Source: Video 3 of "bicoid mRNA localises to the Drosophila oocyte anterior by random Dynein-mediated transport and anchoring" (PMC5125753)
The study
Bicoid (bcd) mRNA is found at the anterior of the oocyte from stage 9 of oogenesis. The authors use live imaging, photobleaching, photo-conversion and super-resolution microscopy to ask how it gets there and how it is kept there.

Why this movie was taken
It is a fluorescence recovery after photobleaching (FRAP) experiment on bcd RNA at the anterior of living stage 9 oocytes. The RNA (bcd 3'UTR with MS2 stem-loops) is labelled by the coat protein MCP-GFP, which carries a nuclear localisation signal; together this is called bcd*GFP. GFP is shown in grey; some signal may be free MCP-GFP or autofluorescence. Left panel: control (vehicle only). Right panel: Colcemid, 400 μg/ml, which depolymerises microtubules, added 20 min before bleaching. Confocal images, every 5 min for 60 min; the printed clock starts at -1 min, before the bleach. The bleached region is not marked in the frames we saw. Scale bars 50 μm.

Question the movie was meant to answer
After bleaching, does fluorescence return in the bleached part of the anterior bcd signal, how much and how fast, and does this differ between control and Colcemid?

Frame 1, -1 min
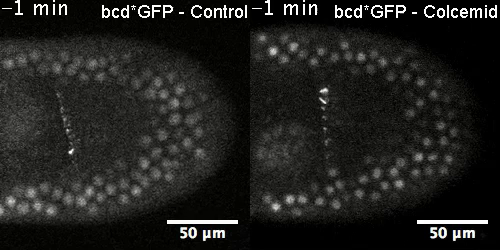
The oocyte, at the posterior of this stage 9 egg chamber, holds bcd RNA along its anterior margin, where it meets the nurse cells. Nurse cells make bcd RNA and pass it into the oocyte through ring canals. Other work indicates that dynein then carries it along a loosely ordered microtubule network that grows from the cortex, most densely at the anterior (PMC4580948). This localised RNA later supplies the Bicoid protein that patterns the head and thorax.

In both oocytes, bcd*GFP forms a thin, broken row of foci along that margin, as expected of RNA packed into particles, with the brightest clusters toward one end of the row. In the control, a much fainter tail continues past the bright cluster. The oocyte interior is nearly dark, so little concentrated RNA is visible there. The round nuclei surrounding the oocyte belong to follicle cells, and the large, faint one anterior to it is a nurse cell nucleus; their signal probably reflects NLS-bearing MCP-GFP rather than bcd.

Bleaching will test whether this row is a static store or is replenished by newly arriving or exchanging RNA, and whether that needs microtubules. The Colcemid oocyte, after about 19 min in drug, still has anterior RNA, so the accumulation has not been wholly lost over that time. Microtubules are unlabelled, so their loss is assumed, and one snapshot cannot reveal turnover.

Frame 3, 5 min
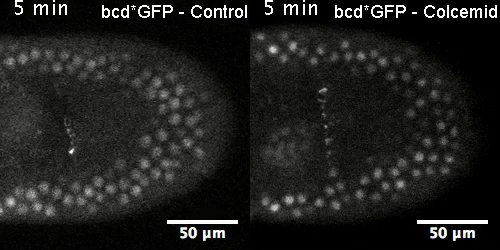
The bleach has extinguished GFP on part of each anterior RNA row, and five minutes later the control oocyte has not visibly rebuilt its missing half. The RNA itself is presumably still there, carrying dark coat protein. The diffuse signal around the bleached margin also dropped at 0 min, most deeply on the nurse cell side in the control. About two-thirds of that loss there has returned by 5 min, probably by diffusion of free MCP-GFP. The foci have not returned with it, so neither fresh coat protein binding to the bleached RNA nor rapid arrival of labelled RNA has restored them yet. The unbleached foci hold their places without spreading into the gap, arguing against fast sliding along the cortex. The faint tail past the bright cluster, outside the bleach, has also gone, which suggests a slightly different depth.

In the Colcemid oocyte, the bleach left the main corner cluster with roughly two-fifths of its signal and nearly erased the second one. By 5 min the main cluster is near half and the second shows as a faint streak. That could be early recovery or a small focus shift. It is too early to compare the treatments, especially as the bleach depths differ.

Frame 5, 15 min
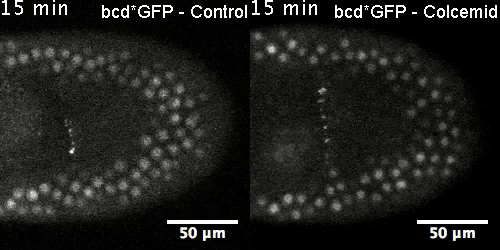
In the control oocyte, the anterior bcd RNA is still exchanging little. Fifteen minutes after the bleach the emptied half of the row has no new foci, while the unbleached foci stay next to it, anchored by the same bright cluster. Small changes in their brightness are no larger than the flicker between time points. Since most of the diffuse signal has returned, free MCP-GFP is probably available, so the continued gap suggests that bound coat protein exchanges slowly and that few labelled particles arrive or move in from the neighbouring foci.

In the Colcemid oocyte, the row keeps its spacing, and both corner clusters look brighter than at 5 min. The main one is now at about 60% of its signal before the bleach, and the second, almost erased at first, at roughly a quarter to two-fifths. That could be modest recovery, which at this point would not need Colcemid-sensitive microtubules, but the nurse cell nucleus has also changed in appearance, so a focus shift could explain some of it. The RNA has now been in drug for about 35 min without dispersing, consistent with retention that does not need those microtubules over this period.

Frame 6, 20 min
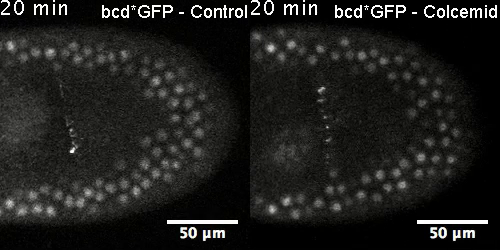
The control oocyte now shows more bcd RNA along its anterior margin, but most of this probably reflects a different depth rather than five minutes of delivery. A faint thread with a weak focus has appeared toward the end of the margin away from the bright cluster. It covers the outer part of the bleached stretch and also about 7 µm of margin past the original end of the row, where little RNA showed before the bleach. The middle of the bleached stretch, nearest the surviving foci, is still empty. The surviving foci also look brighter, with short strands angled off them. Over the same interval, many follicle cell nuclei have changed position or been replaced in view, so the section probably now cuts RNA that was previously out of plane. Slow recovery of bleached RNA remains possible, and the thread would have to persist and strengthen at a steady focus to support it.

The Colcemid oocyte, with nearly unchanged follicle nuclei, is the cleaner comparison. Its foci keep their spacing, and its corner clusters are at most slightly brighter than at 15 min. Its RNA remains anchored after about 40 min in drug.

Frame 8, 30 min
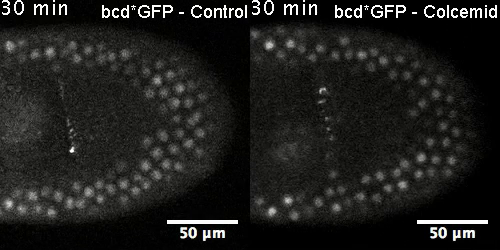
The control oocyte's anterior bcd RNA is still being replaced little, if at all, where the bleach was deepest. The faint thread seen at 20 min has persisted through 30 min, while the follicle nuclei changed less than before. Its part in the outer bleached stretch is slightly stronger, now near that stretch's average before the bleach, but its part on margin that showed little RNA before has stayed level. It is therefore real RNA on the margin, but its sudden appearance fits a depth change better than progressive recovery. Between the thread and the surviving foci, about 13 µm of bleached margin has regained no foci. The bright cluster has become more compact, losing the short strands beside it. Those strands could be particles moving slightly within the anchored patch, or simply leaving the focal plane.

In the Colcemid oocyte, the main corner cluster has spread into a small hook and the second cluster is a little brighter than at 20 min, so slow partial recovery there is possible. Several unbleached foci farther along the row have dimmed, and the middle ones now sit about 1-3 µm farther posterior, as if the margin were bowing into the oocyte or the section had changed. Slight defocus or imaging bleaching could explain the dimming as easily as RNA loss. Most of the row persists about 50 min into drug, so retention still looks insensitive to Colcemid.

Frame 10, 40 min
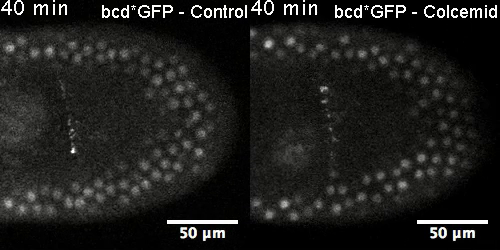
The anterior bcd RNA remains largely immobile in both oocytes 40 min after the bleach. In the control, the bright cluster holds its place and the middle of the bleached stretch is still empty, even though free MCP-GFP has long since refilled the space around it. The short strands beside the surviving foci open and close between time points without the patch spreading, which favours small particle movements or focus changes within an anchored patch over net delivery. The faint thread at the other end has not clearly strengthened since 30 min, which does not suggest steady delivery there.

In the Colcemid oocyte, the corner clusters hold the partial signal they had by 30 min, the main one still hook-shaped and the second no dimmer. The weak foci near the opposite end of the row remain faint but visible. One middle focus has moved slightly farther posterior, so the margin may be bowing toward the oocyte interior, or the section may cut it differently. About an hour into drug, the RNA remains confined to the margin, further supporting retention that tolerates Colcemid.

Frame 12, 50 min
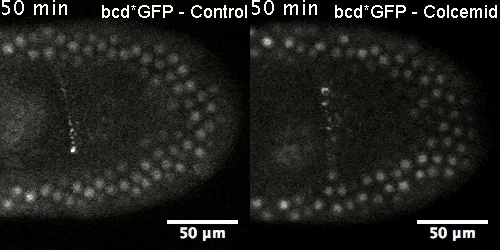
The anterior bcd RNA is still held in place, and 50 minutes after the bleach neither oocyte has fully rebuilt its bleached signal. In the control, the bright cluster and its short strands keep almost the same arrangement, and the middle of the bleached stretch next to them remains empty. The faint thread at the other end now runs closer to the follicle epithelium. It lengthened by 45 min, just as follicle nuclei were replaced in view, and did not strengthen afterwards, so a new section through existing RNA explains that extension better than steady delivery.

In the Colcemid oocyte, the main corner cluster keeps its small hook shape, and neither corner cluster has clearly gained since 40 min. Each is still brighter than just after the bleach. This fits a partial, early return that has levelled off. The unbleached mid-row foci vary, some fainter and some not, so loss of RNA cannot be inferred. After about 70 min in drug, most RNA remains at the margin, consistent with anchoring that does not need Colcemid-sensitive microtubules.

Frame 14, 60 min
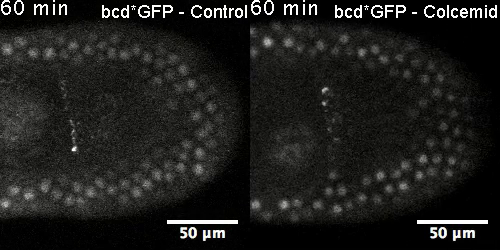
The anterior bcd RNA ends the hour still largely immobile. In the control, the bright cluster keeps its place, and the middle of the bleached stretch, nearly empty through 55 min, shows at most a trace of signal at 60 min. The thread beyond it is more beaded but not clearly stronger than at 50 min. The follicle nuclei have shifted moderately, so a slightly changed section could account for the beading, though slow, slight recovery cannot be excluded.

In the Colcemid oocyte, the hook has closed into a compact spot and its neighbour has brightened, reaching roughly a third to nearly half of its signal before the bleach, while the unbleached mid-row foci have faded. The neighbour's gain may be slow exchange that needs no Colcemid-sensitive microtubules, or packing and focus, since the nurse cell nucleus also looks different. Focus, imaging bleaching and modest RNA loss cannot be separated for the fading foci. After about 80 min in drug, the RNA still present remains near the margin.

Together this suggests stable anchoring at stage 9 rather than rapid microtubule-dependent replenishment. Other work describes continual active transport followed by stable anchoring later in oogenesis (PMC13728150). One oocyte per treatment, with unequal bleaching, cannot rule out a small Colcemid effect.

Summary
Nurse cells supply bcd RNA to the oocyte. In both stage 9 oocytes it already sat in discrete foci along the anterior margin at -1 min. Bleaching removed the control row's half away from its bright cluster. In Colcemid it left the main corner cluster with about two-fifths of its signal and nearly erased the second. By 5 min about two-thirds of the diffuse signal lost beside the control row had returned, probably as free MCP-GFP, but the bleached foci had not. Unbleached control foci held their places and did not spread into the gap.

From 20 min, a faint thread appeared in the control. It covered the outer part of the bleached stretch and also margin that had shown little RNA before. Both parts rose together, just as the follicle nuclei changed, so a new section explains most of it. The middle of the bleached stretch stayed near empty through 55 min. In Colcemid, both corner clusters partly brightened, mainly in the first 20 min, and RNA stayed on the margin. Most bcd RNA therefore appears anchored, with limited exchange.

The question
Partly answered. In the control, about 13 µm at the middle of the bleach showed no measurable return through 55 min and only a trace, barely above noise, at 60 min. The outer bleached stretch regained roughly its average signal before the bleach, but probably largely through a changed section. In Colcemid, the main cluster went from about 40-50% of its earlier signal just after the bleach to about 65-70% by 20 min, then changed little overall. The second went from about 5% to between a third and nearly half by 60 min, while a weaker bleached focus beside it did not recover. Recovery is thus slow and incomplete, and Colcemid does not visibly reduce it. Unequal bleaching, focus changes and one oocyte per treatment prevent a firm comparison. Persistence about 80 min into drug supports retention without Colcemid-sensitive microtubules. In another movie from this study, Tau-GFP filaments were lost within about 10 min of Colcemid, yet anterior bcd was still visible at 60 min. In a third, photoconverted bcd stayed in its patch for 55 min while dimming by about half, from bleaching or loss.

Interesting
1. The Colcemid clusters regained some signal while the deepest control gap did not. The partly bleached clusters may exchange coat protein or capture diffusing RNA without microtubules. Confidence is low, because focus also fits and the bleaches differed. Equal bleaches in z-stacks, with photoconverted coat protein on the same RNA, would separate coat exchange from RNA arrival.

2. In Colcemid, the unbleached mid-row foci fade and some end about 3-7 µm farther posterior, while the corner clusters stay near their place and the control foci stay bright. Microtubules might help hold the shape of the anterior margin or position part of the RNA, although focus and imaging bleaching also fit. Unbleached z-stacks with a membrane label, with and without drug, would separate these.

3. In both oocytes the brightest foci lie toward one end of the row. This could mark a favoured anchoring site or a nearby ring canal, though two oocytes are few. Three-dimensional imaging with ring canals and cortical actin labelled would test it.

